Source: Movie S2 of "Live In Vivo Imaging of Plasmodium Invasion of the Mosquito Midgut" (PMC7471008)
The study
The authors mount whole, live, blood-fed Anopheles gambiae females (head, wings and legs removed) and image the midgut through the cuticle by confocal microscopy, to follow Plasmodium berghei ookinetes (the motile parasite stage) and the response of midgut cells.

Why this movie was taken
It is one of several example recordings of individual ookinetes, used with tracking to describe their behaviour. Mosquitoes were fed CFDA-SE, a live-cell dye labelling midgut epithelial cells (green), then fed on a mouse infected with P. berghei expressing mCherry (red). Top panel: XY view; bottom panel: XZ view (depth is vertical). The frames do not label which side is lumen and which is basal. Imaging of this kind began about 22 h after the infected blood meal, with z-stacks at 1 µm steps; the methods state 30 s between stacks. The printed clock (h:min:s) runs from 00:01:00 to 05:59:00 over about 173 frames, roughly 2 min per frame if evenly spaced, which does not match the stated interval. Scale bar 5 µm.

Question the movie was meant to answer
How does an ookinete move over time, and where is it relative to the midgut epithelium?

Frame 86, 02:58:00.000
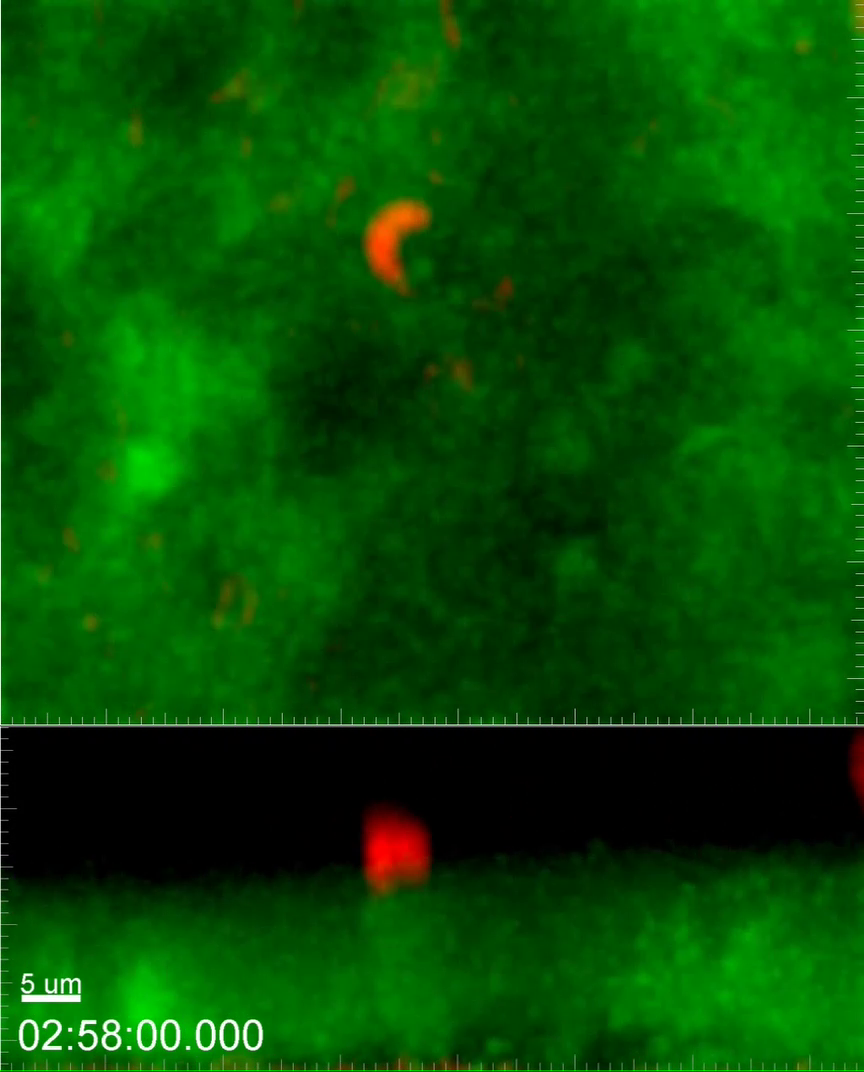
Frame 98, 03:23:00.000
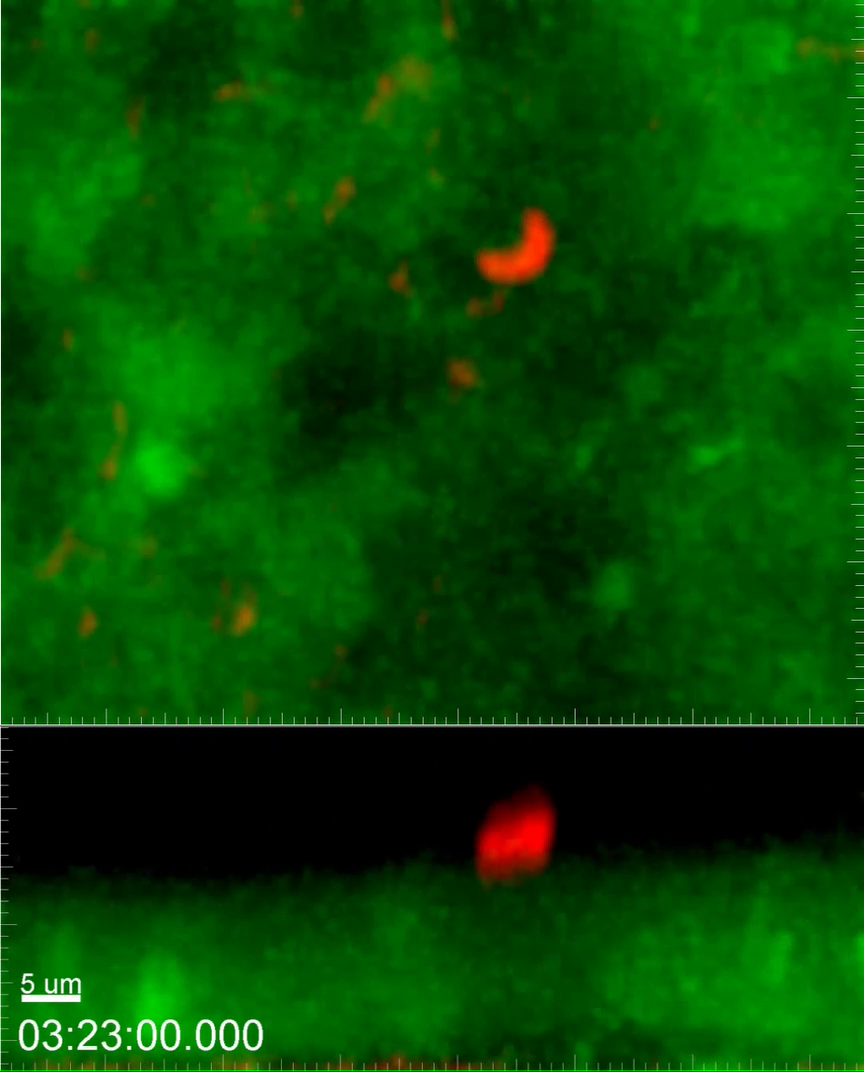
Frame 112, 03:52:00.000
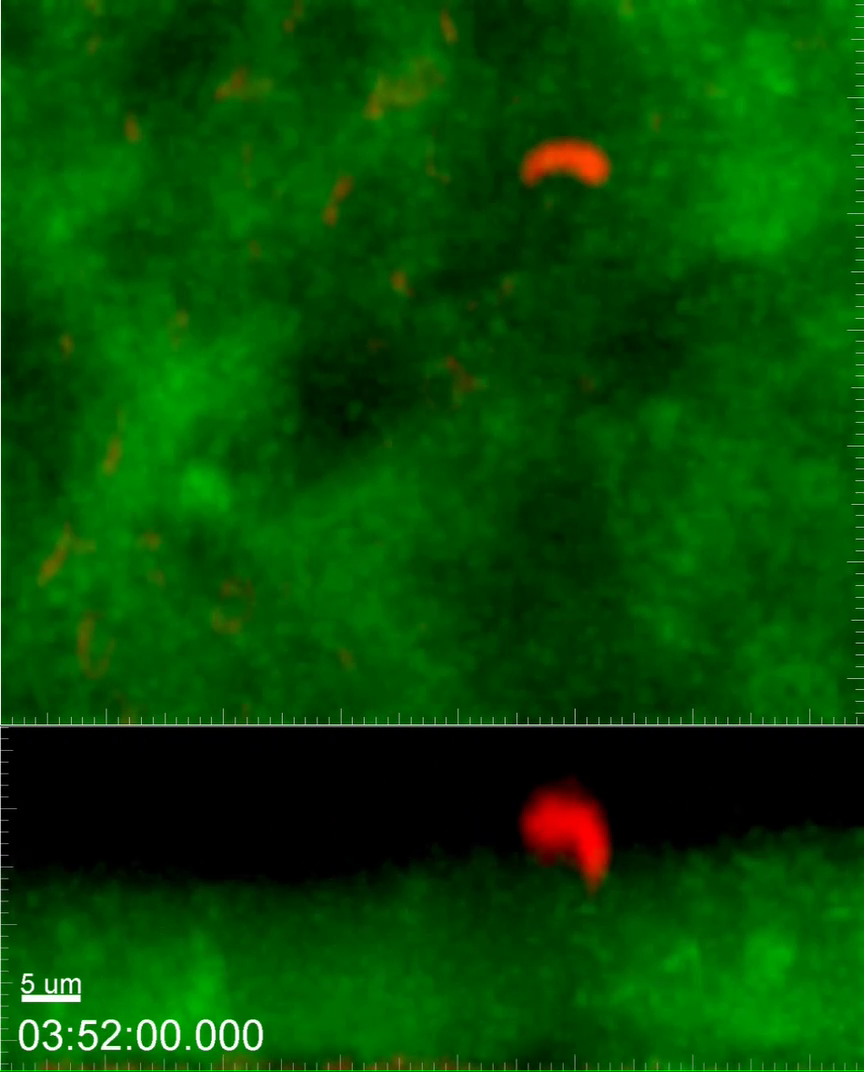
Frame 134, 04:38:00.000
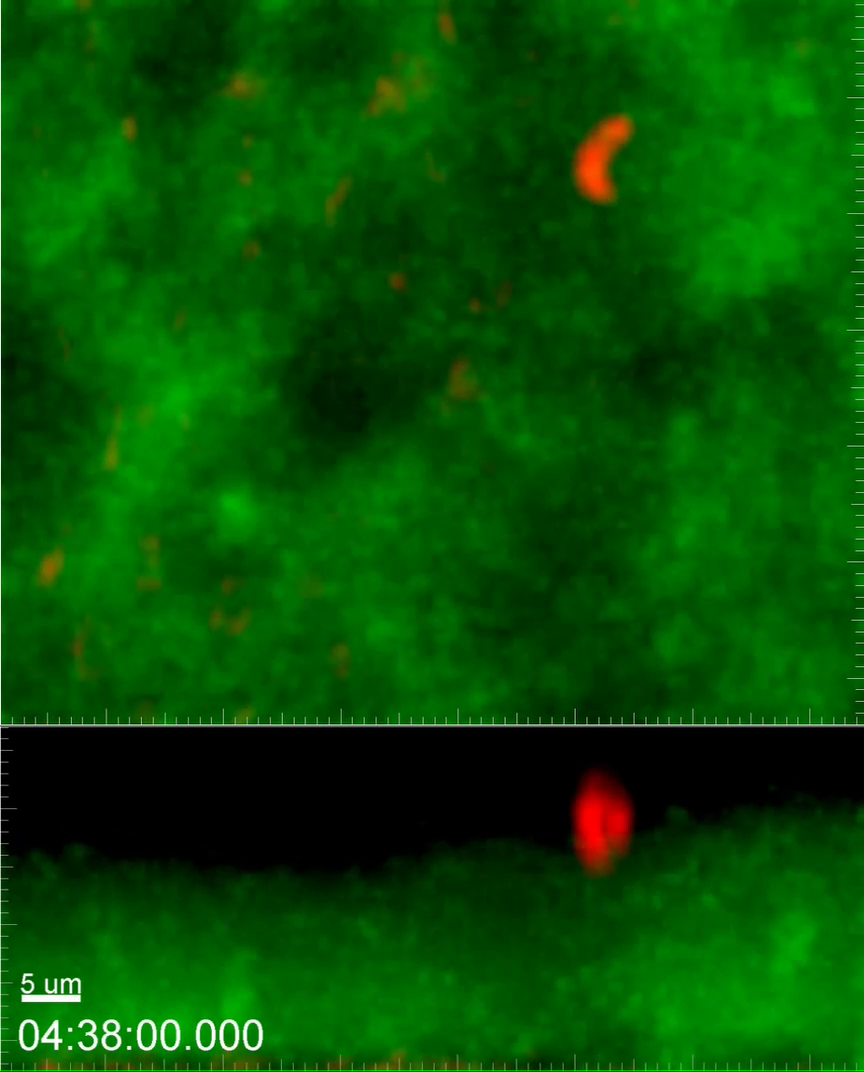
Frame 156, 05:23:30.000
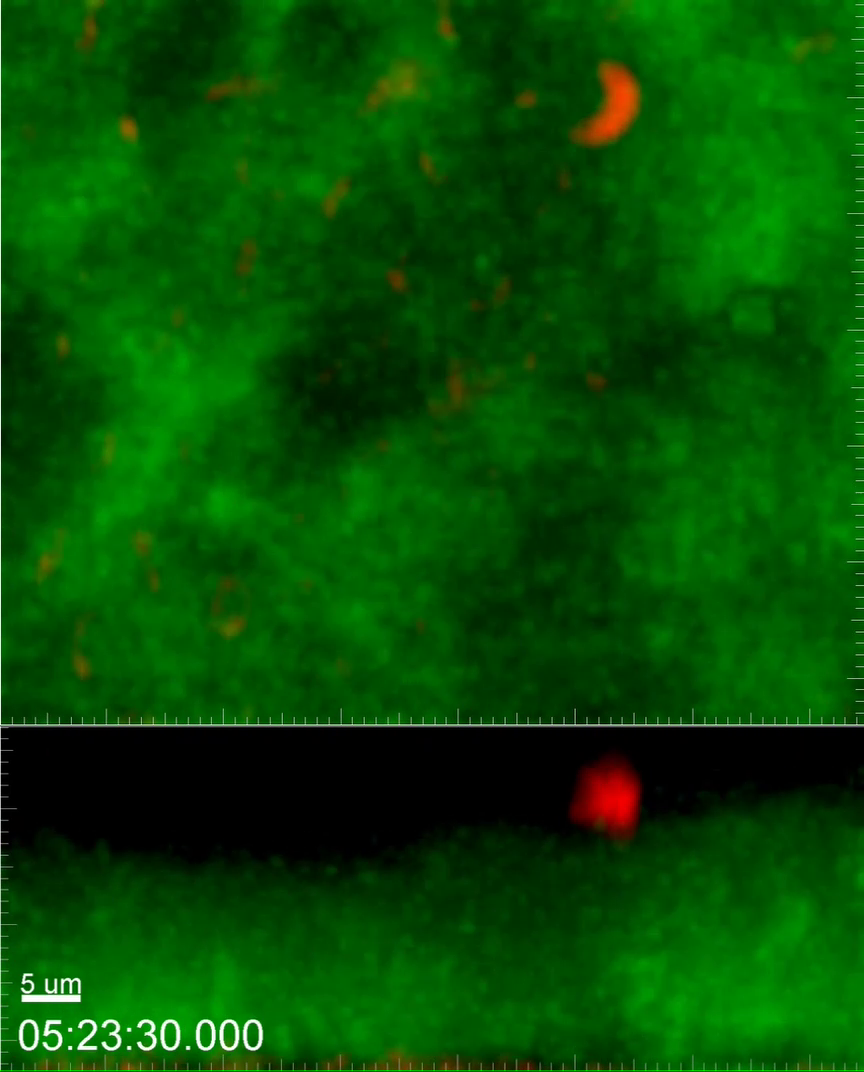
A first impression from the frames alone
One tip stays anchored at the epithelium while the body pivots around it, followed by an abrupt release. Seen: at 03:52-04:15 the crescent is hooked, with one tip steeply down and overlapping the dye boundary while the rest of the body stands clear and swings. The notes measured that tip as staying within about 1 µm laterally for roughly half an hour. By 04:25 the hook is gone and the body has jumped by nearly 100° within one interval. Inference: a localized grip, perhaps apical attachment or probing of one cell, held while motor force acted and then failed. It may be an aborted invasion attempt, which is rarely timed in a live mosquito. The alternative is a tip caught mechanically in a groove or in overlying material.

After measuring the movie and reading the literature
Malaria parasite pivots on one lowered tip
In one movie, for about half an hour, a malaria parasite on the mosquito gut tilted one end towards the gut cells while its other end swung round further, but it was not shown that the lower end was attached or that the sudden turn afterwards was a release.

Two things the claim needs could not be tested: that the lower tip touches a cell, and that it then lets go. The movie is a pair of projections about two minutes apart, without a membrane label or apical marker. What follows concerns one episode in one parasite, in one of three movies measured.

The stance is real. Between frames 109 and 126 the crescent tilts so that one end points down at the edge of the dyed epithelium. It is the most upright phase, 7.8 um tall against 5.2-6.9 um in the other phases measured. Over 16 frames the lower tip spreads 1.2 um and the other 3.3 um, the lowest ratios of 157 windows, though an unrelated window comes close. Overlays fit by eye.

The hold is softer than stated. The 1 um figure is true only along x. In y the tip moves 3.75 um. Nearby tissue moves 1.3-3.4 um in y but deforms, so slip could be almost nothing or 2.5 um. Only frames 119-126, about 14 minutes, stay within 1.2 um.

The 98-degree turn that follows is not tissue motion, but calling it a release goes too far. It is clockwise like most turning, and 15 of 59 early steps exceed 80 degrees. Overlap with the dye edge is 1.5 um before and after, less than the 2.5 um average of the first 100 frames, when the parasite spun freely. Centroid and turning rates do not rise afterwards. A roll would move the tip 1.3 um and a spin 5.2 um, and the frames cannot tell them apart. Axial blur exceeds the overlap.

The other movies do not repeat the pivot: 0 of 2. In S1 an invading parasite stands tip-down for minutes before entry, but there the lower tip moved more than the other over frames 10-20. In S3, without contact, the tips move more equally. These comparisons used unequal window lengths and only part of S3.

The paper places this parasite among 43 of 143 that touch without invading, and reports surface spinning. Its Fig 2C appears to end before the event. Prolonged stationary rotation of ookinetes is known, and so is waving of sporozoites on one attached end. What remains new is the unequal tip motion on the luminal side in a live mosquito, in one parasite. I read it as slowed spinning with one end lowered; a grip or failed entry stays possible but untested.

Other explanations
1. True tip anchoring or aborted invasion, about 15%. Needs an apical marker, a membrane label and fast stacks; none can be run here. For: lowest-ratio episode in S2; S1 has a similar posture before entry. Against: the tip slides in y, dye-edge overlap is no deeper than during free spinning and does not change at the turn, and S1's lower tip is not held while the rest swings. This movie has no caspase, actin or calcium channel, so a cell response was not measured.
2. Passive hindrance by a groove or lumen material, about 15%. For: nearby tissue deforms by 1-3 um, and the parasite ends 1.2 um above the dye edge. No direct evidence either way.
3. Projection and sampling effect only, about 5%. XZ hides y and axial blur exceeds the overlap; against, the tip asymmetry is present in XY.
For the turn: roll or resumed spin is not separable at about 2 min per frame.

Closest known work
Nearest: PMC7526910 (opened by keyword): ookinete spiralling, gliding and prolonged stationary rotation without displacement. Same: long turning in place. Differs: dissected midguts, within the cellular layer or at the basal lamina, no tip resolved. What is left as new: unequal motion of the two tips on the luminal side in a live mosquito, in one parasite.
PMC8557484 (opened by keyword): sporozoite 'waving', attached at one end with the body moving around. Same geometry, other stage, in vitro.
PMC4286792 (opened by keyword): strict handedness; cites Vlachou 2004 for stationary rotation and Zieler and Dvorak 2000 for surface exploration before crossing.
PMC555762 (opened by keyword): hypothesis that mutant ookinetes invaginate but do not penetrate the apical surface; fixed tissue.
PMC7471008 (source, opened): spinning and the contact class.
Vlachou 2004 and Zieler and Dvorak 2000 were not read themselves.

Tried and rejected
Splice or repeated frame at 126-127: frame differences are uniform. Tissue drift as cause of the jump: rejected, about 0.5 um or less. Tissue drift as cause of the y slip: partly accepted. One masked local correlation gave 4.0 um in y, which would make the tip almost fixed to tissue, but tiles disagreed and deformed, so it was not used as a correction. Using S1 as a positive control for the pivot: rejected, since its lower tip is not the stiller one over frames 10-20. Angle steps where the body looks nearly straight (about frames 136-138) were not interpreted. First tracking script printed nothing and was rerun as a check.

